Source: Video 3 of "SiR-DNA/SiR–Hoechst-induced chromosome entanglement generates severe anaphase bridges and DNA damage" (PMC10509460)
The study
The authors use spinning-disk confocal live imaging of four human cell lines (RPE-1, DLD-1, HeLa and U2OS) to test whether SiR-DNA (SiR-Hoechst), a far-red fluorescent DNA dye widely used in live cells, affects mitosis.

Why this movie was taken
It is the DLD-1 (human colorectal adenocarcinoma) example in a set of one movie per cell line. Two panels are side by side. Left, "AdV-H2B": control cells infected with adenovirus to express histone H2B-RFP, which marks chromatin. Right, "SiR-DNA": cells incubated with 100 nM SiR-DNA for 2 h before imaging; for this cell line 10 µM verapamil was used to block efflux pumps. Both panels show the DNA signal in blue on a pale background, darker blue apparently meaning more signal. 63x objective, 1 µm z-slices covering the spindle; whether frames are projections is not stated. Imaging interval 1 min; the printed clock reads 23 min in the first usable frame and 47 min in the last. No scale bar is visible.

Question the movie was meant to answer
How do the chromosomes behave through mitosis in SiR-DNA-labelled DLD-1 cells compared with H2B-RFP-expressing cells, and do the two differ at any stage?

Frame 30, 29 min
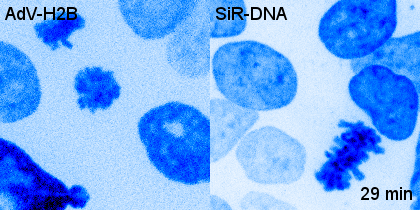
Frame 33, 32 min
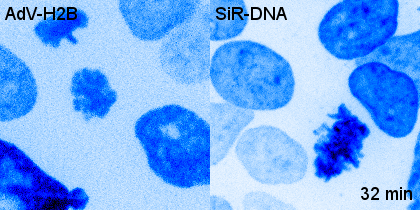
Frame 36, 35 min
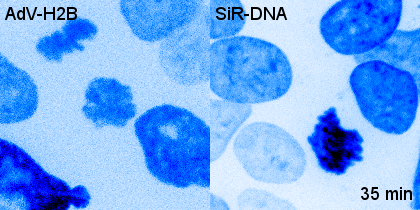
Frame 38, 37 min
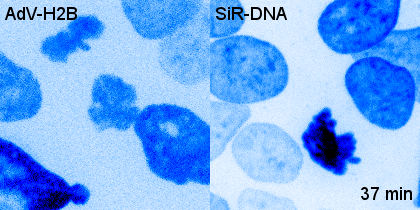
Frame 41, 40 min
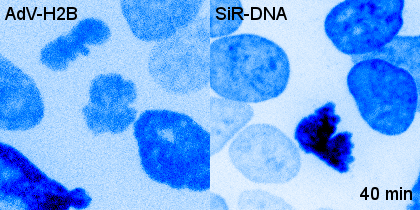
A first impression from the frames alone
Anaphase-like thickening with no gap between sisters. Seen: after about 31 min the plate shortens and thickens across its faces until it is nearly round at 35 min. Chromatin stays continuous from one side to the other. The H2B cell goes from a rounded cluster at 23 min to two clear sets by 25 min. Known: topoisomerase II must remove DNA links as cohesin is cleaved, and minor-groove Hoechst dyes are reported to interfere with this enzyme. Inference: centromeres may be pulled poleward while arms stay entangled all along their length, so the whole plate deforms rather than a few chromosomes forming bridges. Unresolved cohesin or arrested spindle elongation could look the same. Verapamil was added only in this condition for DLD-1, and there is one cell per condition.

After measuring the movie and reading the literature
Dye-stained chromosomes start to separate but stay joined
In the one DLD-1 cell shown with the DNA dye SiR-DNA, the chromosome plate fattens into a ball at the time of separation but never opens a gap, which is the main result of the source paper, explained there by chromosome arms that stay tangled while centromeres part.

What cannot be tested here comes first: this movie has no centromere, spindle, cohesin or topoisomerase marker, no z-stack and no verapamil-only control. It can show shape, not mechanism.

When a cell divides, the paired chromosome copies in the plate should part and leave a gap. In the one SiR-DNA DLD-1 cell they do not. From 29 to 35 min the plate goes from 65x26 to 53x41 px as one connected mass. My gap measure, 0 for an empty gap, is 0.82-0.92 in frames 34-40 and still 0.57 at the end, when the mass is a bow-tie. The same measure finds the gap in the H2B cell: 0.00 from 24 min, two masses from 25 min. Early frames are hardly saturated, and thresholds agree on the trend. The observation is real.

Rounding alone is normal: controls pass through it for a frame or so. The abnormal part is that no gap follows. Tilt may add to the rounding.

Across all movies, 6 of 6 SiR-DNA cells and 0 of 6 controls show it. V6's late frames are by eye because segmentation merged neighbours. These are chosen examples; the paper's DLD-1 rate is 42%. One RPE-1 cell (V1) thins to a bridge, gap value 0.21, so the plate does not always stay solid. Verapamil is not the general cause, since Methods name it only for U2OS and DLD-1 and RPE-1 and HeLa fail too.

The source paper reports all this as 'severe chromatin bridges' joining apparently all chromatids, and Fig 1A shows what looks like this cell. In U2OS, centromeres separate while DNA stays joined, in about 75% of severe-bridge cells; in the rest some centromeres stay behind. In RPE-1 and U2OS severe bridges need 640 nm light on the dye, and slow spindle elongation is seen only in cells with them.

So the arm-joined reading is supported in U2OS and inferred for DLD-1. The topoisomerase II part is untested. Dye binding alone is not enough, and in fly cells topoisomerase II loss sends sister centromeres to one pole, although arm bridges also occur. Light-made crosslinks or damage joins fit as well or better. The authors left mechanism out.

Verdict: a true observation that is the headline of the source paper; nothing new is left beyond a measurement in one cell.

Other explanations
1. Topoisomerase II block by dye binding alone, without light: about 0.05. Dye without 640 nm light gave no severe bridges in RPE-1 or U2OS. In fly S2 cells topo II depletion or ICRF-187 sends sister centromeres to one pole, unlike Fig 4A; at 72 h of RNAi arm bridges also appear, so a late, light-triggered topo II failure (about 0.2) is not excluded.
2. Light-made DNA-protein or DNA-DNA crosslinks or damage joins: about 0.4. The Discussion cites UV-Hoechst histone crosslinks. Untested.
3. Uncleaved arm cohesin: about 0.1. Centromere separation in U2OS argues against general separase failure; arm-only retention untested.
4. Spindle elongation failure first: about 0.05. Elongation is slow only in cells with severe bridges and normal in dyed cells without them. Correlation, not order.
5. Verapamil as the cause: below 0.05. Methods name it only for U2OS and DLD-1, yet the RPE-1 and HeLa cells show the defect. No verapamil-only DLD-1 control was found, so a contribution is open.
6. Two separated sets overlapping, or tilt, as the whole account: about 0.03. No gap opens in 12 more minutes; V1 and V5 show it edge-on. No z-stack to prove it.
7. Saturation: rejected for frames 30-35.

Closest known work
Nearest: PMC10509460 (source, opened): same movie, same defect, and the CENP-A and tubulin test the first reader proposed, done in U2OS. What is left as new is only a plate-thickness and gap measurement in one DLD-1 cell, which is not a new finding.
PMC5962532 (passages opened): SiR-Hoechst causes DNA damage and G2 delay in RPE-1 and U2OS, verapamil in U2OS; no anaphase shape result in the passages read.
PMC2525683 (passages opened): topo II depletion in fly S2 cells gives arm bridges and centromere nondisjunction; differs in species, cause and centromere behaviour.
PMC4686863 (passages opened): ICRF-193 with PICH loss in chicken DT40 cells gives nondisjunction, bulky bridges and binucleation; differs in cause and cells.
PMC1762334 (passages opened): PIASgamma loss leaves centromere catenanes with a long metaphase block; here anaphase starts.

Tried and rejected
First segmentations picked up label text and neighbouring nuclei (a check in part; a check for the main movie); those V3 numbers are discarded. V6 SiR: frames 26-28 gave no mask in a check, and a retry on the red channel merged neighbouring nuclei (mask about 9,000-10,000 px), so its low valleys (down to 0.00) are unusable and V6 after frame 25 rests on sight. V5 was first judged by eye and is now measured. Summed signal in the SiR cell rises about twofold, but display is non-linear and saturates, so no claim. Saturation, threshold, verapamil and overlap rejected as full explanations. A Hoechst-topoisomerase II search found no test with SiR-DNA among its hits; weak evidence of absence.

